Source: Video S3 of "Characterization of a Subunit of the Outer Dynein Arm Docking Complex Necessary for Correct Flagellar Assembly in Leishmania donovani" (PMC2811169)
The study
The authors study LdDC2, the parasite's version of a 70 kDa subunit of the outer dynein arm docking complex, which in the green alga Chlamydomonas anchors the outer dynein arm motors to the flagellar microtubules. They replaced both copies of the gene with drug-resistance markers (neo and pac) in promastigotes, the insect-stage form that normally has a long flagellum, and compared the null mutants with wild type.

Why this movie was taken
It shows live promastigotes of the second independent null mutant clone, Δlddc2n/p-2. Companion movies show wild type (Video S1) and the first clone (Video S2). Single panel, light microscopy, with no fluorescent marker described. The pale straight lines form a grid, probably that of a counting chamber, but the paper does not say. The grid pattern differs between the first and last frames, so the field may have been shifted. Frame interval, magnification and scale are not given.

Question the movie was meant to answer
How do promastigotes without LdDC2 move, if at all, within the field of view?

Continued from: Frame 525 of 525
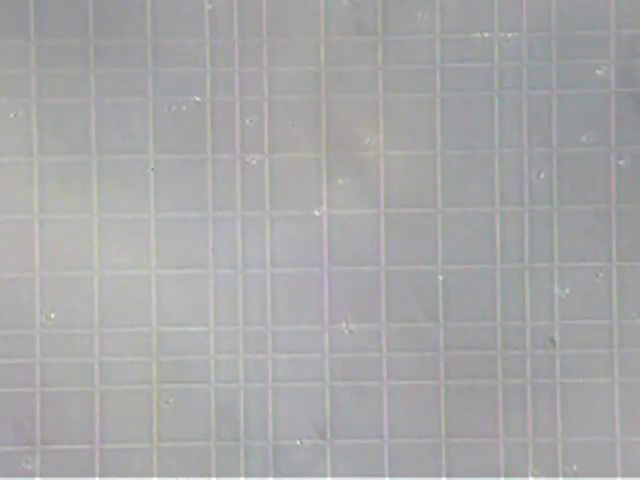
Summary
A promastigote swims when dyneins slide the nine outer microtubule doublets of its flagellum against one another and the sliding becomes travelling bends. In *Chlamydomonas*, the docking complex holds outer dynein arms on those doublets. Without LdDC2, these arms are probably lost or loosely held, leaving inner arms to bend the flagellum.

The null mutants barely travelled. In the first field (frame 1 to about 380, frame interval unknown), singles and close pairs kept their places against the grid. The clearest exception, one cell followed from the upper cross line, crept a little more than one grid square between frames 1 and 353. A few others edged one or two widths.

Some cells were active without travelling. One near the far edge rocked every six to seven frames throughout the first field. A blurred cell in the central column swung out and back twice (about frames 148 to 196), and a cell or cluster on a grid line twitched in bouts. Another wobbled in place from frame 397 onward.

Near frames 382 to 400, and again near frames 477 to 485, the stage or chamber was shifted, carrying cells and grid together. The second and third fields, which overlap their predecessors in part, showed the same near-stillness. Changes between points, rings and arcs mostly tracked focus.

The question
The movie answers the question largely. Most promastigotes of this clone do not travel. Frames 1, 123, 215 and 353 show the same cells at nearly the same grid positions, and the later fields (frames 441 and 525) agree. A minority creep or move in place, and none makes a sustained rapid run.

The companion wild-type movie gives the contrast. Its clear swimmers cross about a grid square in roughly 45 to 70 frames, whereas the best mutant creeper needed nearly 300, if frame rates match. Some wild-type cells also stay put, so stillness of a single cell proves little; the absence of swimmers is the difference.

The rhythmic rocking suggests that at least a few mutant flagella still beat. The movie cannot show how the flagellum fails in the still cells, because flagella are unresolved: they could be absent, short, paralysed or beating ineffectively. Attributing the defect to LdDC2 also requires restoration of the gene.

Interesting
1. A few mutants rock, twitch or loop in place (one rocks from frame 5 to about 380). Inner arms may drive a beat that moves the body without propelling it. In *Leishmania mexicana*, removing one docking subunit, dDC2, reduces the tip-to-base swimming beat, and loss of distal outer arms increases base-to-tip beats (PMC11971395). Confidence in the rhythmic motion is high, in its flagellar cause moderate; frame rate may alias the beat. High-speed imaging of flagella would settle it.

2. One cell crept persistently while its neighbours stayed still (frames 1 to 353). The path is too long and directed for diffusion. Two other creepers moved broadly the same way, so slow local flow competes, although the main one sped up as another stopped. In *L. mexicana* lacking outer arm motors, base-to-tip beating can cause slow backward swimming (PMC12637542, a preprint). Confidence in the displacement is high, in self-propulsion low. Tracking mutants beside killed cells and beads would separate these.

3. Many mutants look compact rather than slender, even when sharp. Losing LdDC2 might alter cell shape as well as beating, or an end-on view and poor resolution could mislead. Confidence is low. Measure body and flagellum length in fixed wild-type, null and gene-restored cells.

